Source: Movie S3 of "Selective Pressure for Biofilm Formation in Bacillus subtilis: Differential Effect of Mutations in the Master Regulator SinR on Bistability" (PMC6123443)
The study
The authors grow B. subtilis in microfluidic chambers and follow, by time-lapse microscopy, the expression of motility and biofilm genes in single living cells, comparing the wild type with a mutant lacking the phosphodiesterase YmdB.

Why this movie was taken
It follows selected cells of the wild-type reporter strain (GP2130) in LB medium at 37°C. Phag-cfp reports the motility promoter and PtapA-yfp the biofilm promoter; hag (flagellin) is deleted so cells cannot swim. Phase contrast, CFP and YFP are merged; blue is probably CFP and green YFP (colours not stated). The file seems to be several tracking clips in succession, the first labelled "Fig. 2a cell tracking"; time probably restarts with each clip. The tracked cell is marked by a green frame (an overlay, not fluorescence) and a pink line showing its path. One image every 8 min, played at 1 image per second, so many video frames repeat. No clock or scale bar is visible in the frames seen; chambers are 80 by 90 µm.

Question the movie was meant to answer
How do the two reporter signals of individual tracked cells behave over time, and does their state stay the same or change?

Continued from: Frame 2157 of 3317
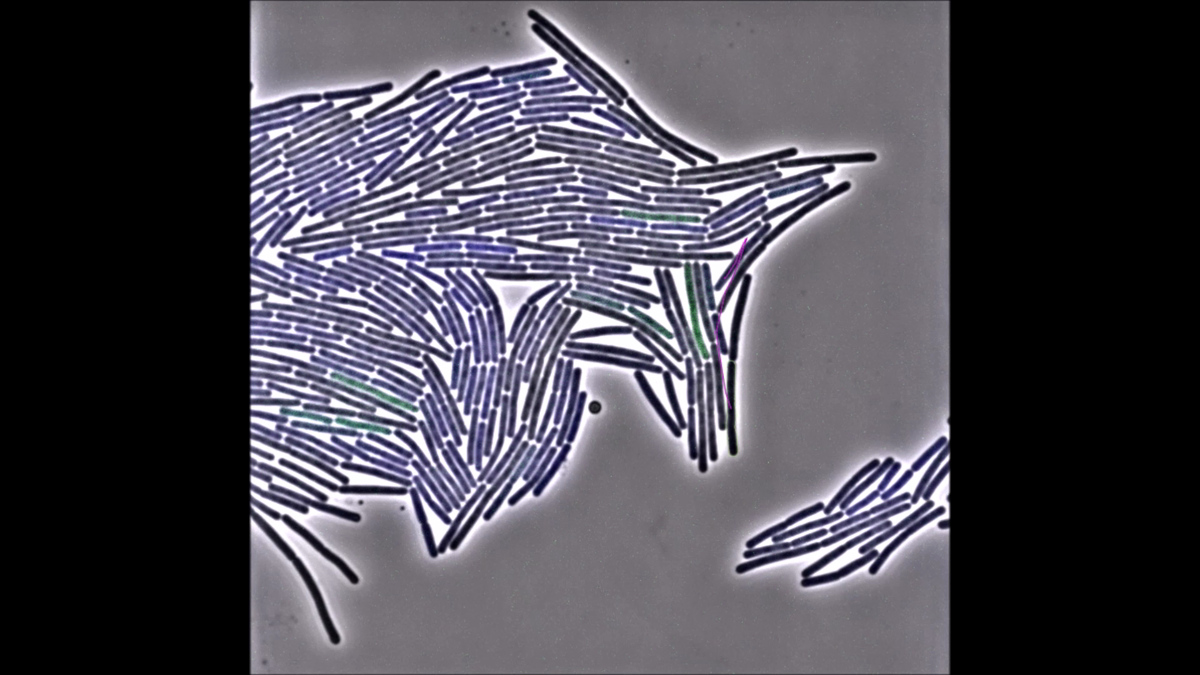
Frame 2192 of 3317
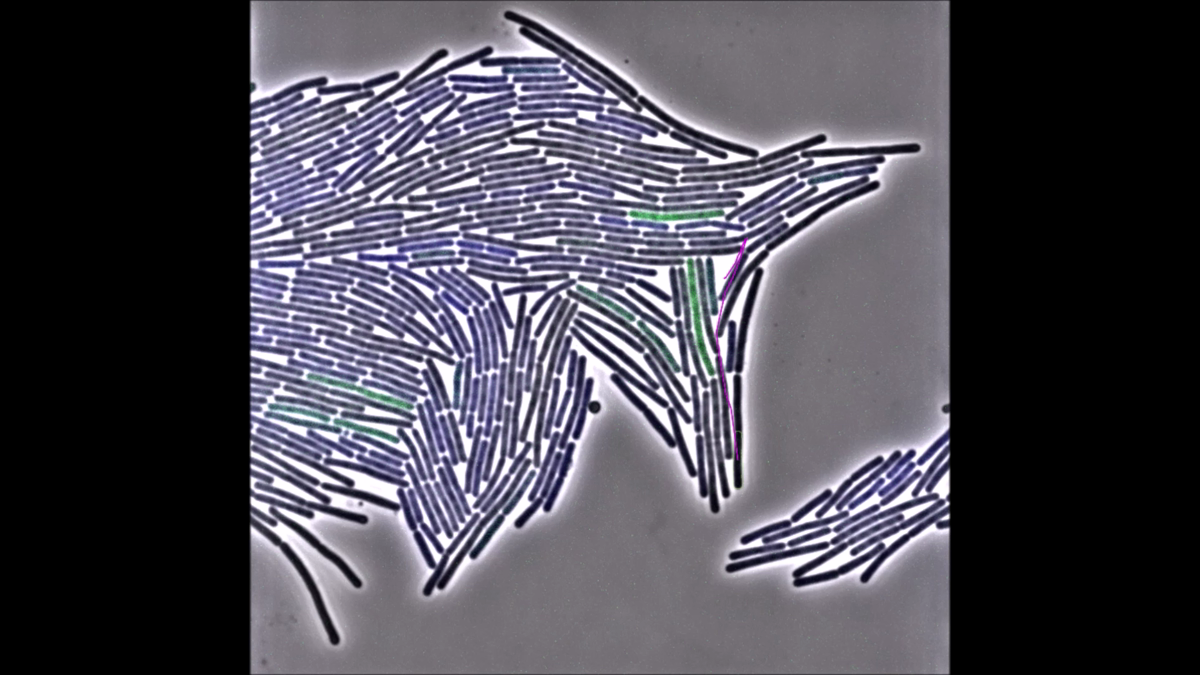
The matrix programme is escalating where it had already started, probably within a single 8-min imaging step. The upper-layer rod's PtapA signal rose sharply while the cell lengthened by about a quarter, so it made YFP much faster than growth diluted it. The file beside the tracked lineage also brightened, but the diagonal pair and the deeper rods rose less. This unequal rise is what SlrR feedback could give once SinR yields, though maturing YFP reports promoter activity with a delay.

Weak signal became clearer in a rod just beside the bright file, one in the central wedge and a few at its lower margin. Some look mixed, as expected if new YFP joins leftover CFP.

The tracked lineage stays low in both. Its marker now encloses only the outer half of the elongated rod, so the cell has probably divided, though no clear gap separates the halves. Growth pressure swung the loose rods nearby into diagonal alignment, closing the gaps around them.

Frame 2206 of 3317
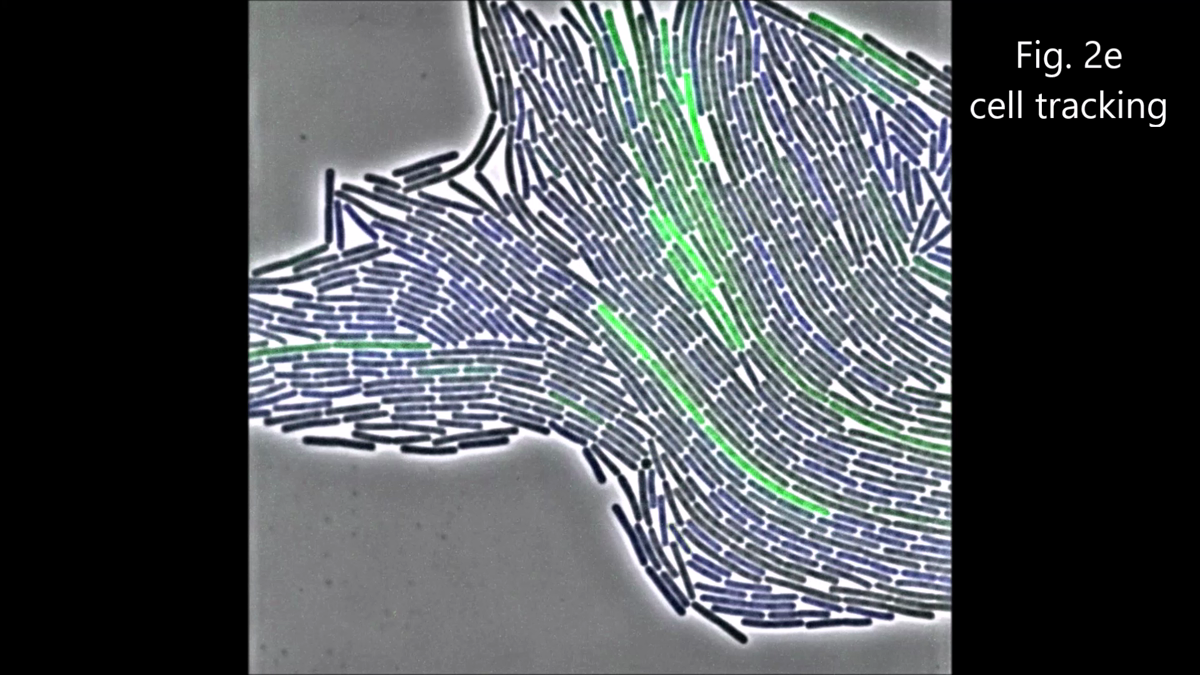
The colony now seen is already split into established states, but the Fig. 2e clip has begun in another chamber or growth history, so its strong PtapA signal is a starting state rather than a sudden switch. The Fig. 2d lineage was still low in both reporters when last seen.

Here the brightest PtapA rods lie in end-to-end files within a band of weaker ones, while a few files away several rods in a row carry strong Phag. Opposite states so close together, each continuing along its own file, fit inheritance through division better than a shared local cue. The weaker PtapA rods could be starting up or diluting old YFP, which one image cannot separate.

The long PtapA file shows few visible gaps, whereas moderate-Phag rods in a loose pocket are short and point in many directions. Higher SigD-dependent autolysin may free those cells, although space also lets them turn. The tracked cell is one of these pocket rods: it carries moderate Phag and no visible PtapA, so it is followed from the motility state.

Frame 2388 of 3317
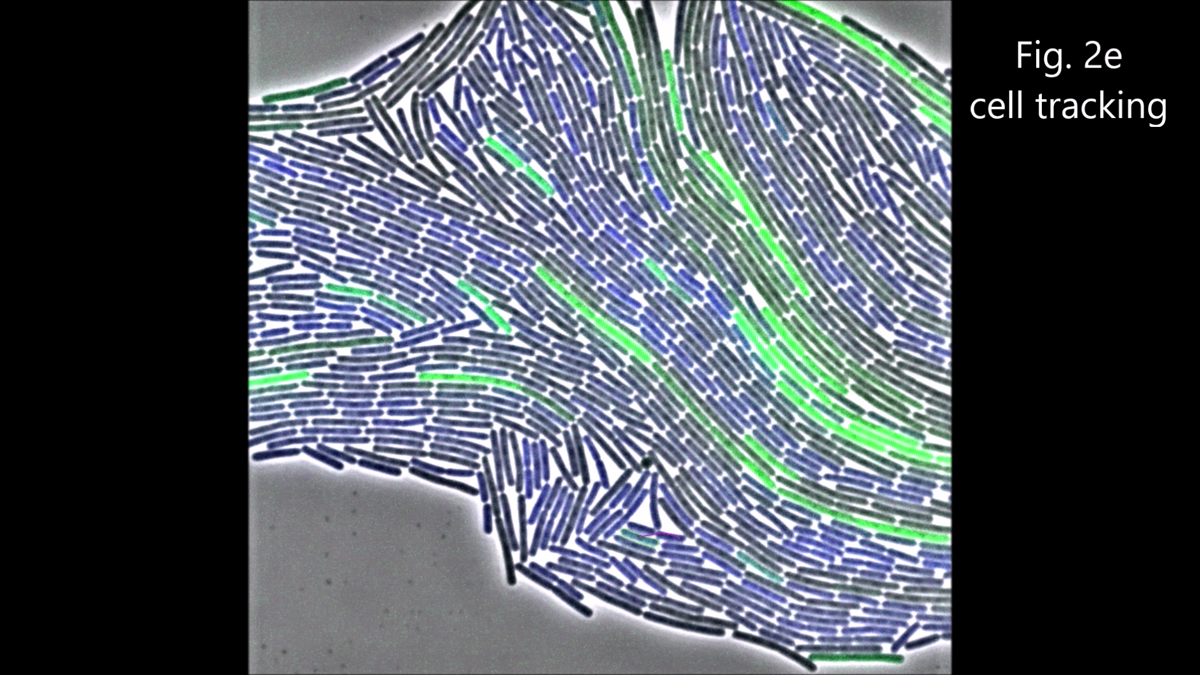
The colony is moving in both directions at once: new cells enter the matrix programme while some older matrix cells wind down. In the side arm, the two weak PtapA files parted, one brightening and its neighbour fading. This settles my earlier uncertainty: weak signal can mean starting up or diluting old YFP. The long diagonal file also dimmed in its middle while both ends stayed bright, so cells in one file, probably kin, differ in output. SlrR may have fallen there, letting SinR repress *tapA*, but no clear Phag gain shows return to motility.

Meanwhile Phag rose in many rods, some right beside the bright PtapA files, probably as SigD activity increased. Scattered rods now carry both signals, as expected if new YFP joins leftover CFP. One lies at the end of the track, which began in a loose, Phag-positive pocket near the lower margin, so the followed lineage is probably switching on.

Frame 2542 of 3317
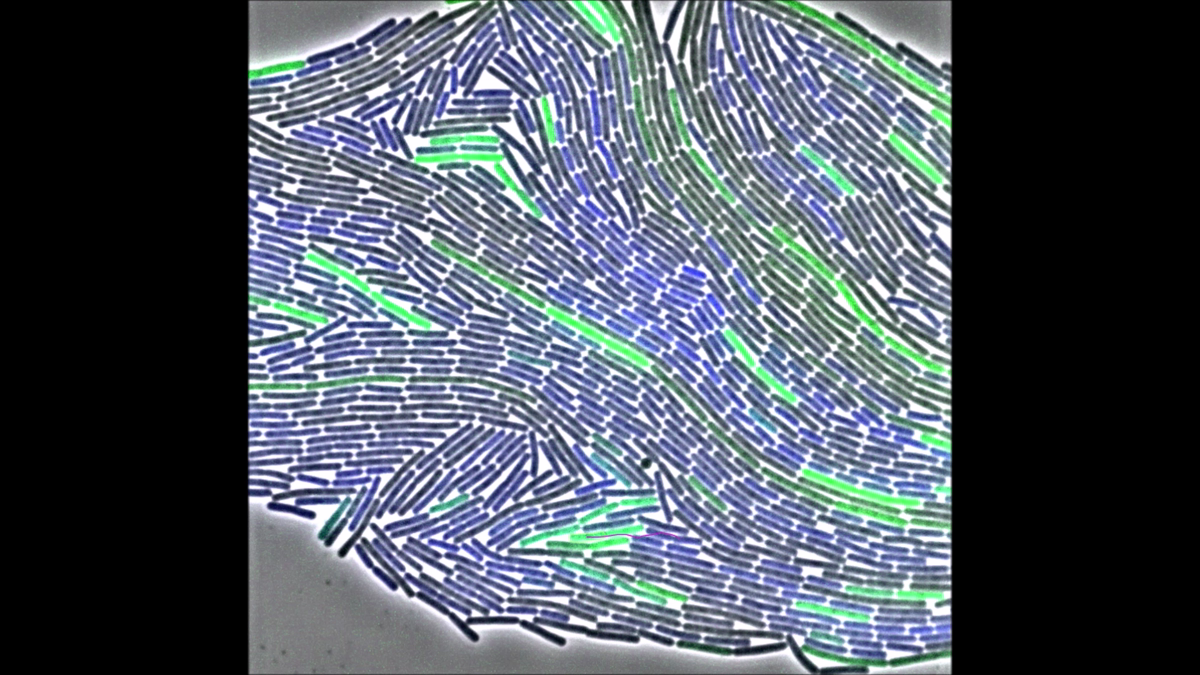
The followed lineage has switched into the matrix programme, as predicted: the mixed rod at the end of its track has given way to a fan of strongly PtapA-positive rods, probably its progeny and close kin. Other mixed rods did the same. The central pair lengthened by more than half yet went from mixed to strong PtapA, so YFP synthesis outpaced dilution while leftover CFP thinned out. In the upper pocket, a bright file became several stacked rods, so matrix cells need not stay in one straight chain. Scattered rods in the right-hand layer and near the lower margin also switched on.

Some older matrix lineages keep winding down. The file in the side arm faded as it stretched, as growth dilution would produce once SlrR falls and SinR represses *tapA* again; it gained no clear Phag. The brightest band was mostly pushed out of view, not switched off.

Beside the central pair, a cluster of rods strengthened its Phag signal, suggesting rising SigD activity next to cells committing to matrix.

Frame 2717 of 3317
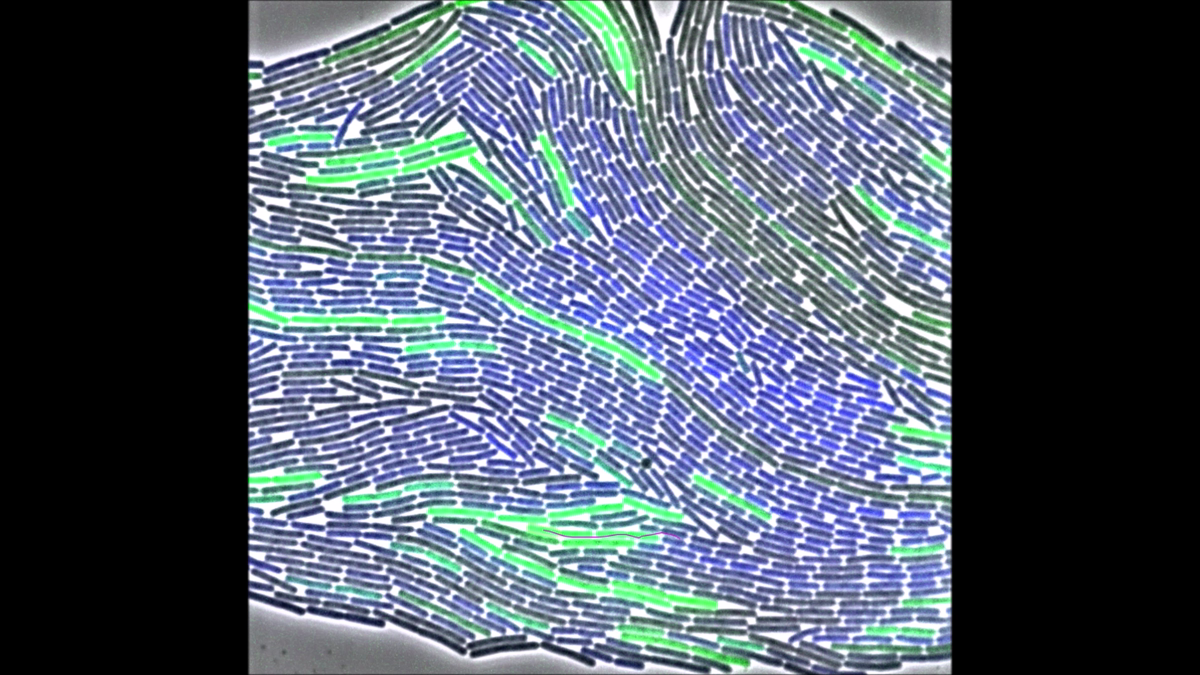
The colony is consolidating three lineage types: committed matrix cells, motility cells and former matrix cells now low in both. The tracked lineage holds its state: its rods stay strongly PtapA-positive while elongating into long files, so synthesis still keeps pace with growth dilution.

The small Phag-bright cluster has become a broad central patch with its signal largely maintained. Division probably passes on high SigD activity, though some neighbours may also have brightened. As it grew, this patch helped push the PtapA-bright central pair toward the chamber edge, yet that pair stayed in the matrix state despite its contact with motility cells.

A faint mixed file below the long diagonal file and a weak rod behind the tracked fan both became strongly PtapA-positive. By contrast, the curved right-hand band and the side-arm file kept fading without clear Phag gain. Their *tapA* promoter has probably gone quiet as SinR repression returned, leaving YFP to dilute; motility evidently does not resume immediately.

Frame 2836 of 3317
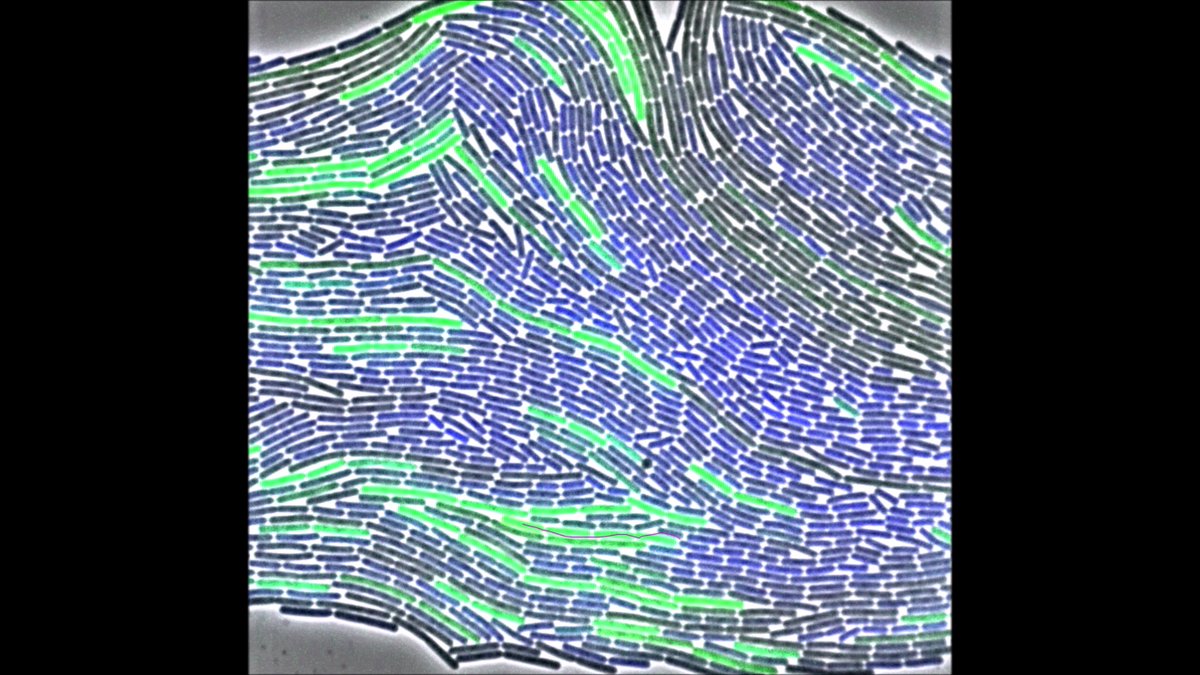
Entry into the matrix state continues, even from within the motility patch. Among the central Phag-bright rods, a single faintly mixed rod became steadily clearer in PtapA as the crowd carried it along, while the rods around it kept only Phag. It is probably switching on, with new YFP joining leftover CFP. High Phag therefore does not lock a lineage out of *tapA* expression, and chance loss of SinR repression is a likelier trigger than a local cue.

Elsewhere, the mixed lower rods of the central PtapA file, a weak file near the upper margin and several rods behind the tracked fan also brightened while elongating. The tracked lineage stays strongly PtapA-positive, so its state persists through further growth.

The former matrix band keeps losing its residual YFP without clear Phag gain, consistent with dilution after promoter shutdown. Most of the Phag patch retains its signal as growth pushes it sideways; some of its short rods turned across their neighbours, so they are not rigidly chained. PtapA rods at its edge were pushed out of view.

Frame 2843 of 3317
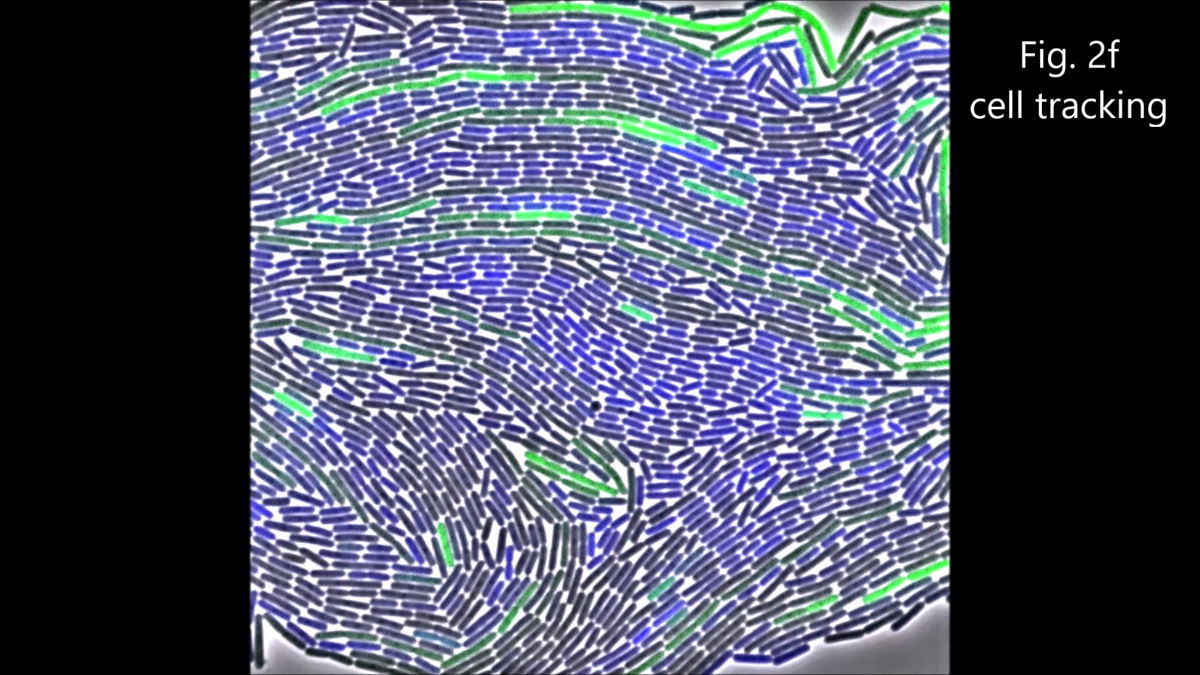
The Fig. 2e lineage was still strongly PtapA-positive when last seen. The Fig. 2f clip then returns to the Fig. 2a–d chamber about 40 min after the end of the Fig. 2b clip, so its pattern can be compared with that earlier stage: the same upper-margin file has buckled further around a gap, and Phag has risen across much of the colony.

Most cells carry weak to moderate Phag signal, strongest in a broad central patch that is probably related by descent, while many rods below it are low in both reporters. PtapA is strong only in scattered rods and a few files, notably along the upper margin. Matrix cells have therefore not spread through the colony, while SigD activity has probably increased in many others.

Several long files carry faint PtapA with short, bright stretches inside them. Upper-layer files were brighter over longer stretches before, so most of their cells are probably diluting old YFP after SinR repression returned, while a few kept producing it. Isolated mixed rods at the edge of the Phag patch could be switching on or leaving the matrix state. No tracked cell is marked yet.

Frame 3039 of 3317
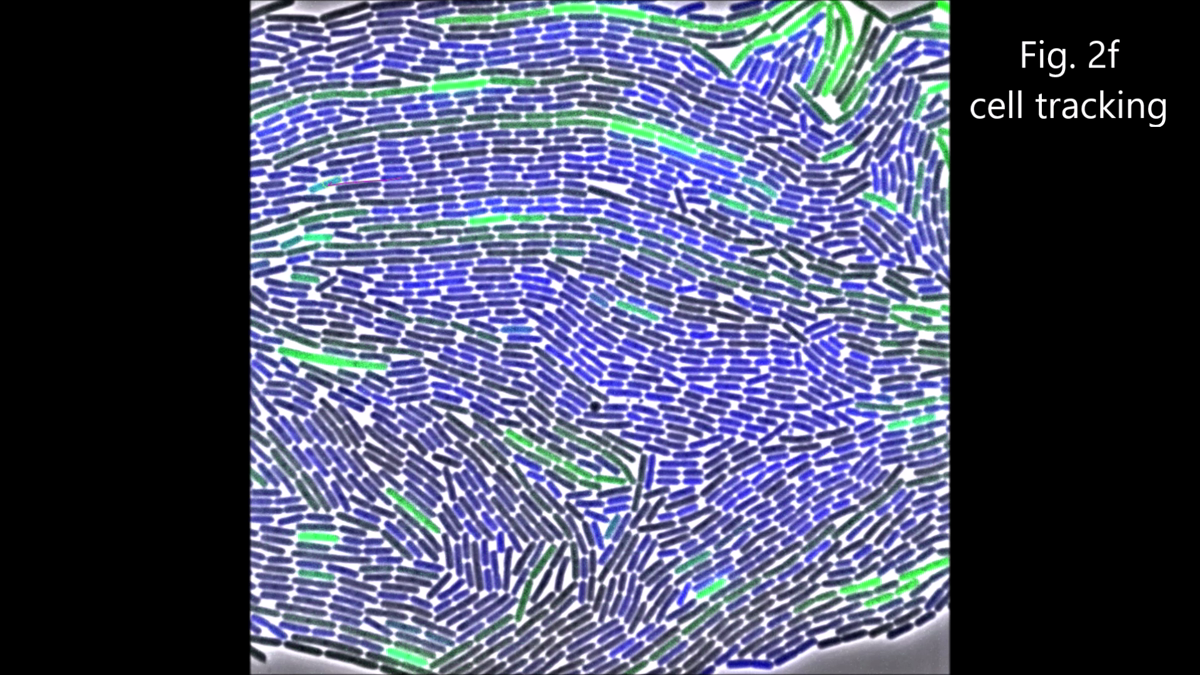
The followed lineage is starting the matrix programme without giving up Phag: the rod at the end of the new track, in the upper layer near the chamber edge, began with strong Phag alone and now carries both reporters. Most rods around it keep Phag or are low in both, so this again looks like a cell-by-cell loss of SinR repression. Its Phag signal stayed about level while the rod lengthened by about half and pinched in two, so CFP was probably still being made and the mixture is not just a leftover. Weak rods near the lower margin also became strongly PtapA-positive.

Other matrix cells are winding down. The folded files below the central patch dimmed as they lengthened, and the long faint files kept fading, so most were probably diluting old YFP rather than escalating. The isolated mixed rod beside the patch grew without gaining PtapA, while another pair at the patch's far edge stayed bright; mixed signal alone does not predict commitment.

Phag meanwhile strengthened across the central patch, suggesting rising SigD activity. Growth pushed the bright edge files partly out of view and packed the buckled margin files into upright stacks.

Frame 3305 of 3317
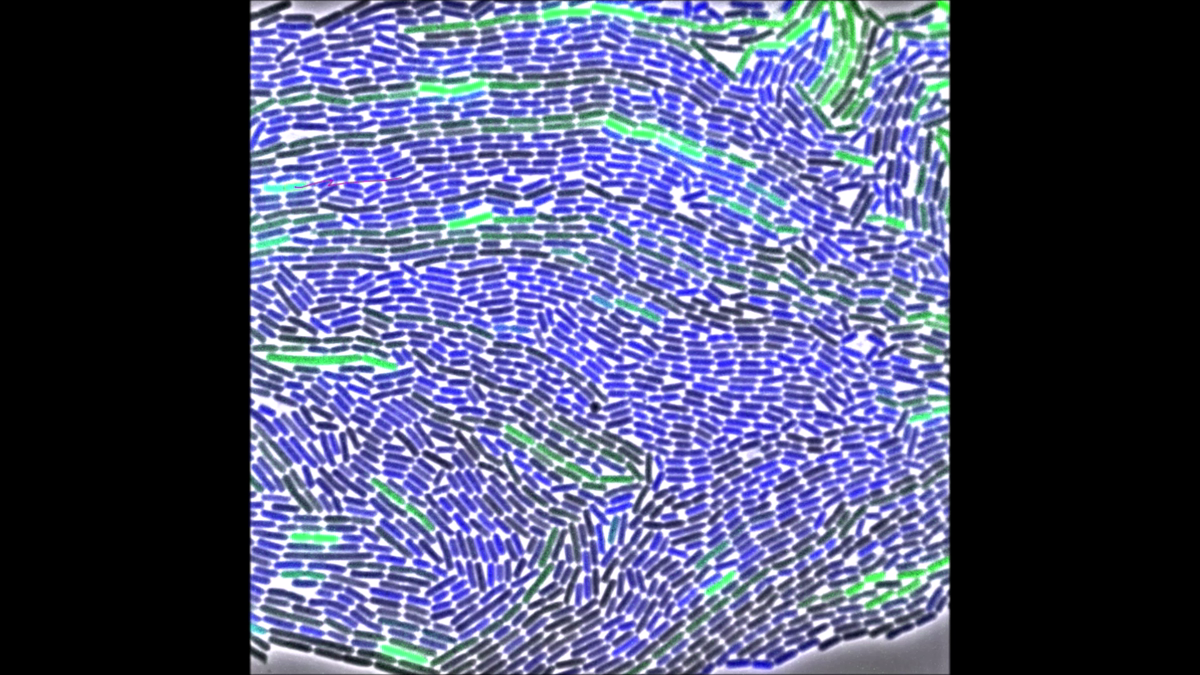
The followed lineage now runs high in both reporters: its PtapA signal climbed stepwise to strong, while its Phag signal stayed about level. The lineage has roughly doubled in total length since it was first marked, and old CFP alone would have fallen by half, so *hag* promoter activity probably continued alongside *tapA*. This lineage has therefore joined the matrix programme without clearly leaving the motility one, while most of its neighbours keep Phag alone. In other work on these strains, a few wild-type cells expressed both (PMC6282208).

The colony as a whole is slowing its growth. Files shift little and the folded file below the central patch stays almost in place, while rods become shorter, from about 3.4 to 2.8 µm, and small gaps open, so division now probably outpaces elongation. Crowding or nutrient limitation may be responsible.

Phag has risen broadly, including in previously dark rods below the tracked layer, so many cells probably have rising SigD activity. But slow growth also lets stable CFP accumulate, so I may have credited too much to the promoter.

Other matrix cells mostly hold: the long bright file near the lower layer keeps its PtapA signal and now looks segmented, and the mixed pair at the patch's far edge also stays bright, one cell dimming slightly. The isolated mixed rod beside the patch keeps fading slowly.

